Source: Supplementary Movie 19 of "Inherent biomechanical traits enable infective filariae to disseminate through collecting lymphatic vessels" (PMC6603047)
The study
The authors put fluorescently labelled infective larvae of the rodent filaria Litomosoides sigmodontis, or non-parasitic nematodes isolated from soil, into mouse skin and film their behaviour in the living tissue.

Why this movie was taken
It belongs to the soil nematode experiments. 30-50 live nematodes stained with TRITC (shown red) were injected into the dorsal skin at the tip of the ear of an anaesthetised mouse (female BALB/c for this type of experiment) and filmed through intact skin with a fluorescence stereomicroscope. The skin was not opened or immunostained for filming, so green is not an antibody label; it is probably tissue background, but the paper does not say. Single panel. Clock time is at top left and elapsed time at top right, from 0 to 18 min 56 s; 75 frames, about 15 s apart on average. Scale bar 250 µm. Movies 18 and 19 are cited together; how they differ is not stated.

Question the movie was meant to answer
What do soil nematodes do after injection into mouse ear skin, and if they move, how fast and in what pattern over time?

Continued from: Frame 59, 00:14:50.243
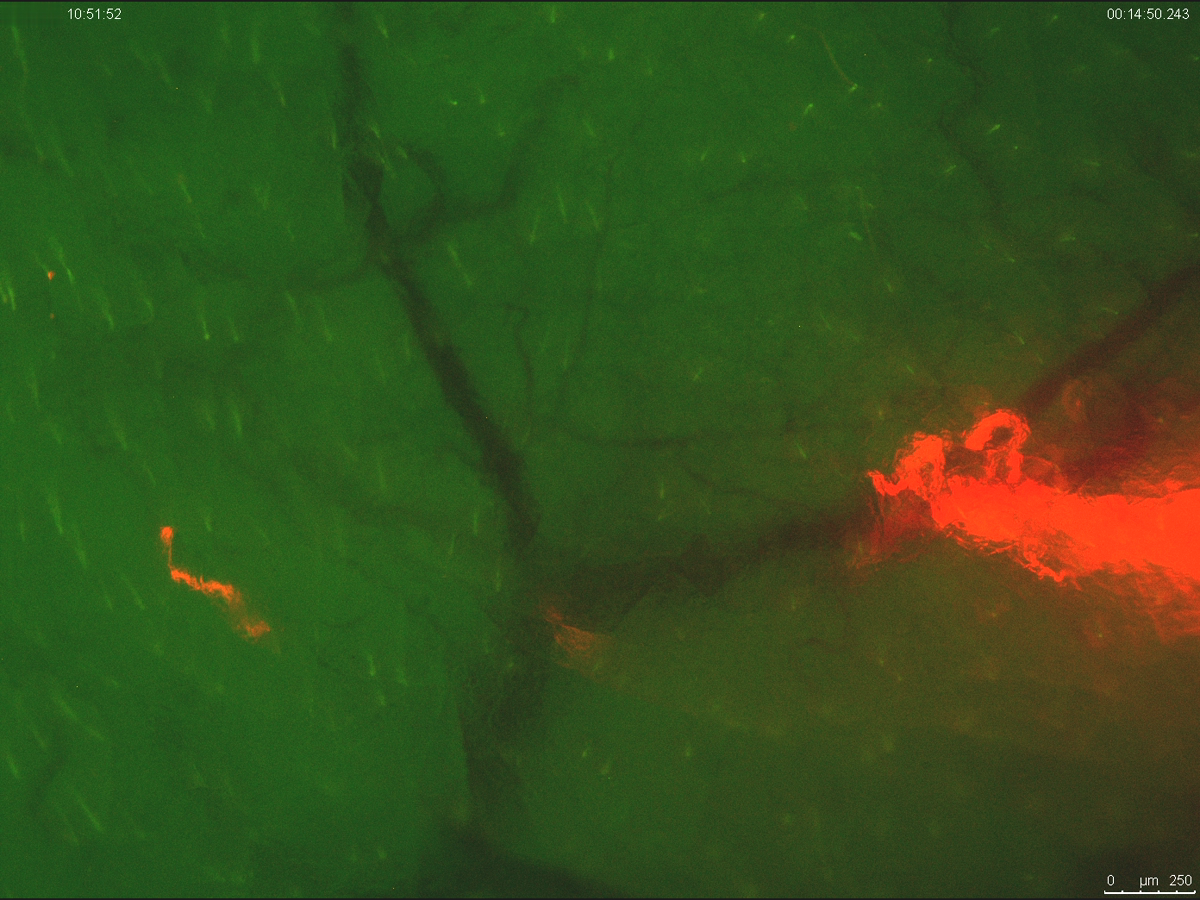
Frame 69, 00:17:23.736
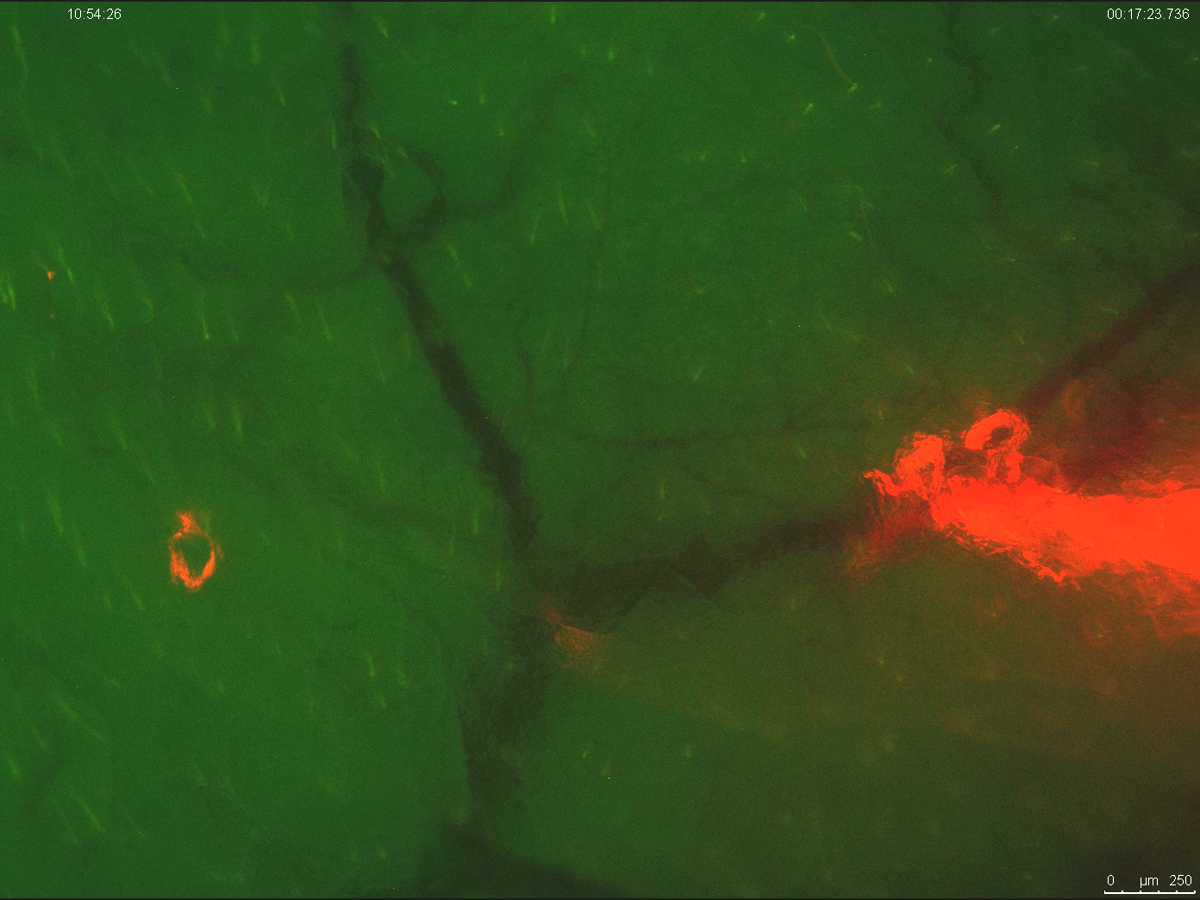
The lone worm abandons its extension back toward the injection side and coils in place, so the wave that seemed to drive it that way produced no lasting travel. It hooks its anchored end first, then within a single 15 s step sweeps in the extended end and folds into a closed loop; over the next 2 min the loop's centre shifts only about 20 µm. The loop's outline is roughly one body length, fitting a single worm curled until its ends meet or overlap. It is alive: the loop narrows, opens briefly at one side and closes again with a blurred end protruding, probably at another depth. Changes are smaller in the last 45 s.

Body-wall muscle contraction biased to one side would hold such a curl, whereas travel needs alternating bends. Local obstruction or a pocket offering little grip could explain this second coil. So could warmth: *C. elegans* held at 30 °C makes more loops and omega shapes than at 20 °C (PMC4216088). Its later slowing keeps fatigue or a light-induced pause possible too.

The deposit stays put, while its trapped projection keeps bending, reaching out and recoiling by up to about 30 µm with little net change.

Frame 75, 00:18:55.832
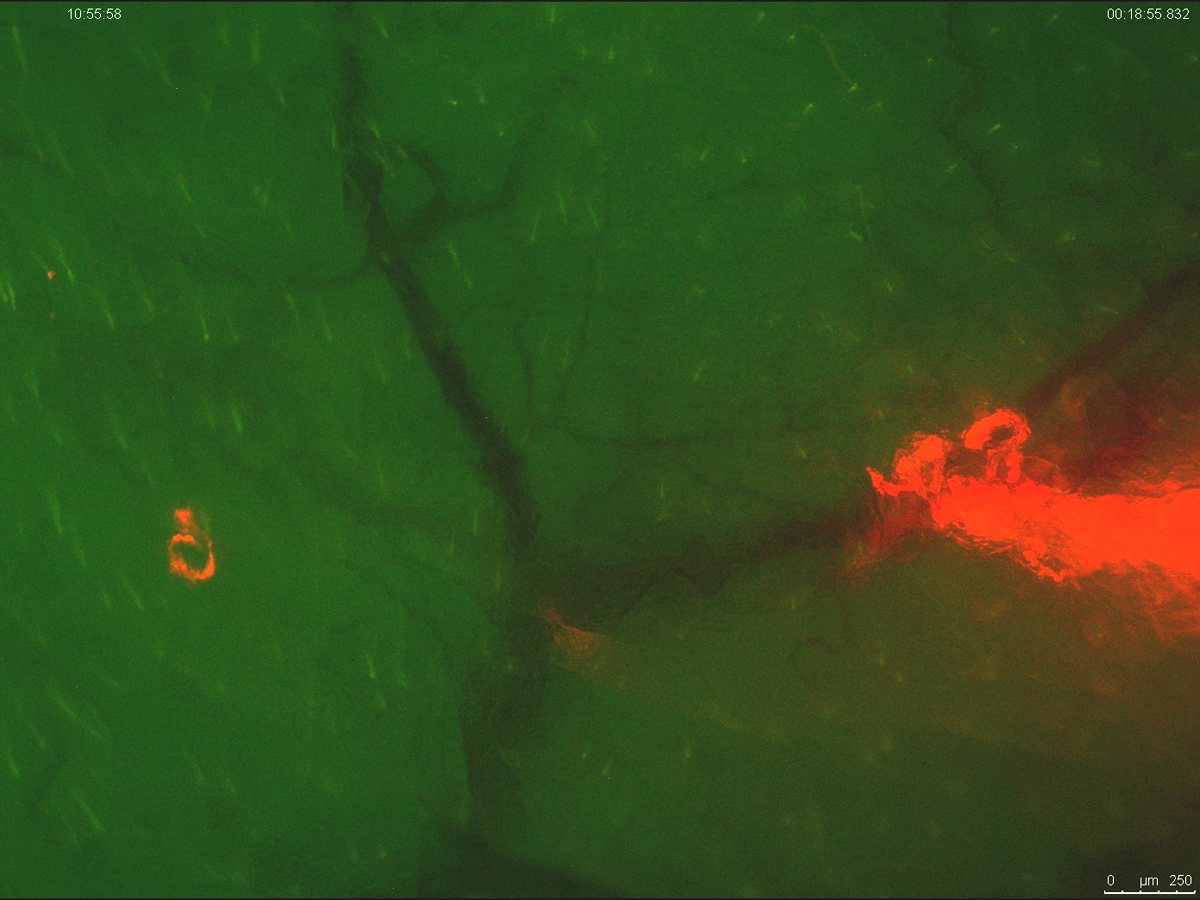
The lone worm stays coiled and makes no visible headway, yet its muscles are still working. The loop first narrows, then shortens and widens as a body strand draws across its opening in the last 15 s, while its centre stays within about 10 µm. The protruding end becomes more distinct, probably as body length slides around the curl or tilts in depth. Continued reshaping argues against paralysis and weakens the idea of progressive slowing, though impaired coordination or a confining pocket remains possible.

The deposit's trapped worm-like projection straightens outward by about 20 µm over the first 45 s, then hooks and withdraws. Repeated reaching and recoil suggest one end is held in the mass.

Over 19 min, general nematode undulation proves sufficient to cross more than 1 mm of skin, but mostly in one burst between stalls and coils. Only this worm clearly travels in these frames. The blurred signal at the fork is probably a second worm that crawled there before filming began and has hardly moved since about 10 min. The dense deposit may hide others, so the movie cannot show how many are alive.

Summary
A nematode travels by passing muscle-driven bends along its pressurised body, and it gains ground only where surrounding tissue resists those bends. In this ear skin, one lone worm, about 0.45 mm long, crawled away from the injection deposit. It moved slowly at first (about 0.7 µm/s to 2:33), faster while crossing a vessel (about 3 µm/s by 5:07), then stalled and restarted near the vessel until 9:43. In the next 107 s its leading end covered about 1 mm, at roughly 10 µm/s. It then backed up about as fast and was looped by 12:17. It unwound partly back toward the injection side by 14:50, probably in a forward turn, but was coiled again by 15:21 and was still reshaping its coil at 18:56. The vigorous burst so late argues that lasting muscle failure did not cause the earlier stalls; local tissue resistance is the likelier reason, though a behavioural or light-induced pause is possible. The deposit stayed in place, with one worm-like projection constantly reaching out and recoiling. A blurred signal at the vessel fork is probably a second, deeper worm, active until about 10 min.

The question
The movie answers partly. One soil nematode clearly moves through the skin: between 0:00 and 12:17 its body shifts about 1.3 mm, and little is added later, giving roughly 1.1 µm/s net over the whole 19 min. Its pattern is intermittent: slow undulation, stalls, one burst peaking near 18 µm/s, then reversal and coiling without lasting headway. The frames at 0:00, 5:07 and 12:17 show the travel; those at 12:17, 14:50 and 18:56 show the turn, extension and second coil. The companion film of the same ear (Movie 18), ending about 6.5 min earlier, shows two worms outside the deposit: one crawls from beside the deposit almost to the lone worm's starting place, the other to the fork. Most of the TRITC-stained material remains at the injection site. Because 30-50 worms were injected and only one can be tracked clearly here, the movie cannot give a typical speed, a moving fraction or a reliable time trend.

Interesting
1. The worm is coiled at 12:17 and 18:56 in nearly the same place, despite extending away in between. A soft pocket or barrier may hold it there, or one end may be caught; warmth may also favour looped postures, as in *C. elegans* at 30 °C (PMC4216088). The recurrence is clear; the cause is a guess. Imaging collagen by second-harmonic microscopy around tracked worms would test the pocket.

2. Speed rises more than tenfold once the worm clears the vessel region. Stiff perivascular matrix giving way to looser tissue is plausible, with moderate to low confidence from one worm; a behavioural switch could do the same. So could entry into a lymphatic vessel, which some soil nematodes reach in skin (PMC6978462). Against a narrow vessel, the worm bends deeply as it runs and soon has room to loop. Filming with a lymphatic marker, and tracking many worms past vessels and in gels of graded stiffness, would separate these.

3. The deposit's projection keeps reaching out and recoiling without leaving. Worms may be alive but entangled, so lack of dispersal need not mean lack of motility. I am fairly confident that it moves actively, less so that it is tethered. Injecting single or well-spaced worms, and recovering deposited worms for viability tests, would show whether crowding holds them.

